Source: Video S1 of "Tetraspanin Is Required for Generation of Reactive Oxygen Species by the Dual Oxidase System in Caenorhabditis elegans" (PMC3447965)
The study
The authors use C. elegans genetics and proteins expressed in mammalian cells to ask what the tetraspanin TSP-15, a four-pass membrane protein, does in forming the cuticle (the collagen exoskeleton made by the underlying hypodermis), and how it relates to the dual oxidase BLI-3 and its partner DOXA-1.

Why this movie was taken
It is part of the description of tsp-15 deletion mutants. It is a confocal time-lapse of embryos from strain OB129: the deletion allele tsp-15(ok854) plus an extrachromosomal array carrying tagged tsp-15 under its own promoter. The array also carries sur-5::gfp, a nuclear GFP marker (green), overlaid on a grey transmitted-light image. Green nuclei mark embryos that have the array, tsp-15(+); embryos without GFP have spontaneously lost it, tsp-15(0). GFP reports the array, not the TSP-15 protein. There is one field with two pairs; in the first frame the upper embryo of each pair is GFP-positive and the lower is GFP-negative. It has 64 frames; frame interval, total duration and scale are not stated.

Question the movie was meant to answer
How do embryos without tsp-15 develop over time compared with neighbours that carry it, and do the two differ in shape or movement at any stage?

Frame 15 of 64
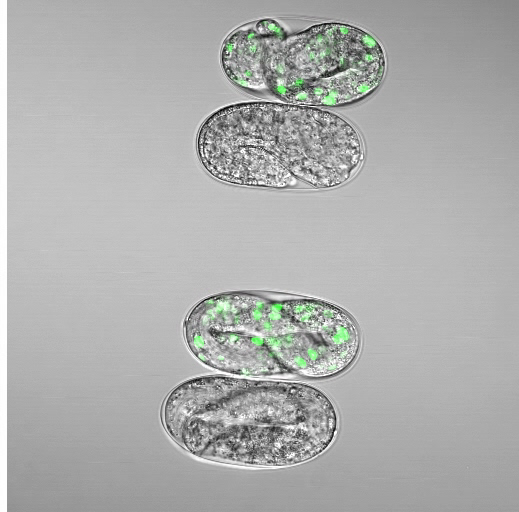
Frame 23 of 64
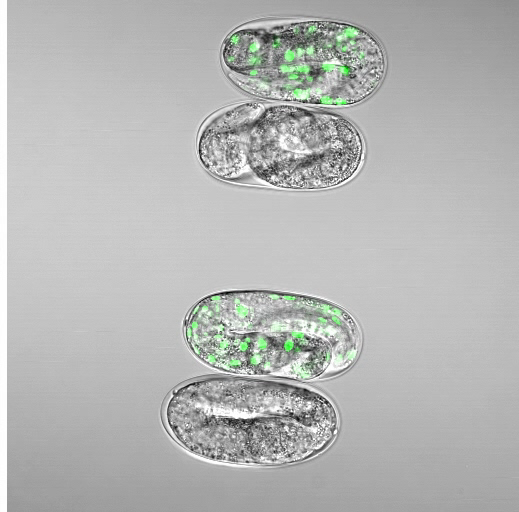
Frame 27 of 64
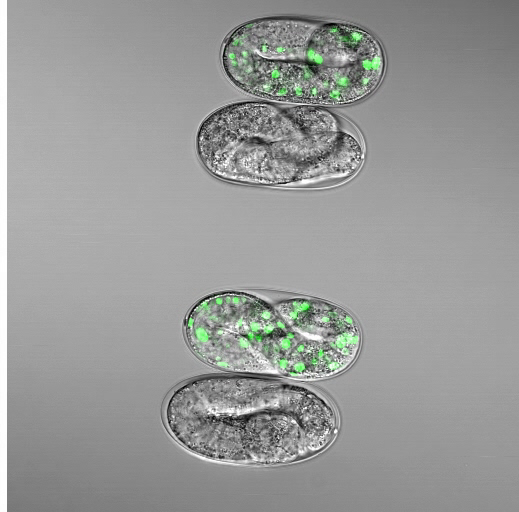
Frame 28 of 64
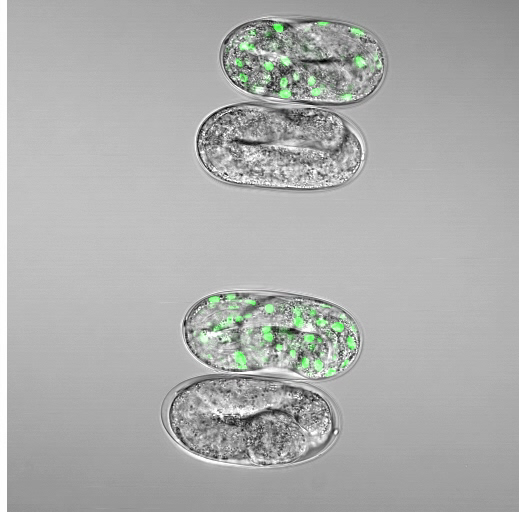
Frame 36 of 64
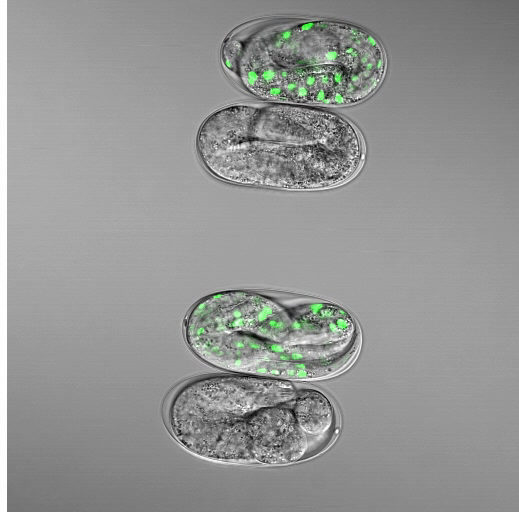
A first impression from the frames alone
Whole-body refolding stops abruptly in both mutants, at a similar interval after 1.5-fold. Seen: the older mutant takes a new posture at frames 15, 17 and 19, then keeps nearly the same fold from frame 20. The younger refolds through frames 26-33 and is nearly fixed by 35-37. Each goes from full refolding to almost none within about two sampled frames, roughly 16-21 frames after its own 1.5-fold. The younger started later, so the stop follows developmental age rather than movie time or illumination. Known: assembly of collagen into a cuticle matrix begins around three-fold. Inference: an abrupt, stage-locked stop looks more like losing mechanical coupling or body-wall support at a set step than like slowly weakening muscle. If so, TSP-15 may first be needed at or just before matrix assembly, well before hatching. Only two embryos were followed, and the frame interval is not stated.

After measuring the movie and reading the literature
Mutant worm embryos freeze before they shrink
In one movie, two of two worm embryos lacking the tetraspanin TSP-15 elongate and keep refolding inside the eggshell, then settle into one lasting fold before they visibly shrink, while two of two neighbours carrying the gene keep moving; the cause was not tested.

What cannot be settled first: with two mutant embryos, no markers and frames minutes apart, this movie cannot test a set developmental step, true abruptness or the cause.

A C. elegans embryo elongates from a bean to a folded worm, first by epidermal squeezing and then with help from muscle. It then needs a collagen cuticle to keep its shape. TSP-15 works with the dual oxidase that cross-links this cuticle. The movie follows two embryos without TSP-15 beside two that carry it.

The pixels support the core claim. Both mutants (2 of 2) elongate and roll, then stop; neither rescued embryo (0 of 2) does. The older mutant makes its last complete refold between frames 19 and 20, the younger between 34 and 35. Patch similarity rises from about 0.4 to 0.75 with midpoints near frames 21.75 and 37; rescued embryos stay mostly at the moving level. As the stops are 15 frames apart in one field, light or focus is not the cause.

Three parts of the reading fail or weaken. The younger mutant is 10 frames behind in stage but stops 15 frames later, an interval 26-43% longer. Stillness builds over three to five frames, and at an inferred 6-8 minutes per frame gradual slowing would look abrupt. The stop is not total: the older mutant moves reversibly at frames 39-43 while the other mutant stays put. That is 1 of 2 embryos, may be passive pushing by the neighbour, and at frame 44 both mutants change, so focus may contribute there.

The stop also precedes obvious shape failure by about 5 and 15 frames (2 of 2), but only by eye; my automated measure failed. The source paper reports normal elongation, terminal shrinking, reduced dityrosine and disordered collagen; I found nothing on the movement stop.

The best explanation, untested here, is a weak, uncross-linked cuticle that fails when collagen should take over support near three-fold. The nearest opened paper shows bli-4 nulls elongating then collapsing at this transition; surface-matrix mutants can lose rolling. What remains new is the lasting stop before shrinking in tsp-15. A serious rival is that wild-type embryos pass through a lull at about 550-650 minutes; my inferred clock puts the stops near 520 and 560, so mutants may enter it and never leave. The rescued embryos kept changing posture at this sampling, so the mutant state is more than the lull.

This is a real, modest extension of a known phenotype. Second-scale filming of many embryos with muscle calcium, attachment and collagen markers would decide.

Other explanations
1. Failure to leave the normal mid-embryo lull (28%). Wild type is active at about 450-550 min, relatively inactive at 550-650, then active again; its authors' preliminary, unshown evidence favours lower muscle activity over structural constraint (PMC9448323). The mutants stop at roughly 520 and 560 min on my inferred clock. For: timing. Against: 2 of 2 tsp-15(+) embryos change posture at nearly every sampled frame, so the mutant state is more severe than the lull. May combine with the lead explanation.
2. General decline or death after leakage or tissue failure (13%). For: no recovery, later collapse. Against: stopping precedes obvious shape failure (by eye), and L0 moves reversibly about 20 frames after its stop (1 of 2 embryos).
3. Muscle or hemidesmosome detachment as primary defect (8%). For: would give paralysis; apical-matrix loss affects muscle anchoring (PMC5769628). Against: normal early elongation and refolding; no marker here.
4. Focus, light, imaging damage or duplicated frames as cause of the stop (1%). Against: stops 15 frames apart in one field, controls keep moving and one hatches at 54, still embryos keep changing slowly.

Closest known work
Nearest: PMC10538796 (opened). bli-4 null embryos elongate, then retract and collapse (220-330 min at 12 C, n=5), near the pre-cuticle-to-cuticle switch, resembling sqt-3 collagen mutants. Same: normal elongation, then late collapse with a cuticle assembly defect. Left as new: a lasting stop of refolding seen before the shrinking, in tsp-15 (2 of 2 embryos); the passages I read report retraction, not movement.
PMC5769628 (opened): fbn-1; noah-1 loss gives less twitching, no rolling, arrest at or before two-fold, muscle function affected; noah-1/2 loss arrests at three-fold and ruptures. Same: surface matrix needed to pass on muscle force. Differs: pre-cuticle proteins, earlier defect.
PMC9448323 (opened): wild-type active, inactive, active phases, lull at cuticle transition. Differs: normal and reversible.
PMC3447965 (source, opened): same embryos; shrinking reported, movement stop not found.
PMC7252243 (abstract only): restates that tsp-15 nulls are embryonic lethal.
Search for embryos that stop moving and shrink: no match.

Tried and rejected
Whole-embryo rigid correlation: same change, noisier. Low-texture void area and pole kymograph: eggshell-spot tracking jumped and values did not follow the eye, so discarded; the order stop-then-shrink therefore rests on eye reading. 'Similar interval in both mutants': weakened, 5 frames remain after alignment. 'Abruptness argues against weakening muscle': rejected, sampling too slow. L0's frame-44 excursion as residual movement: dropped, because U0 changes at the same frames. Ten searches used; none found a report of the movement stop in tsp-15, bli-3 or doxa-1 embryos.

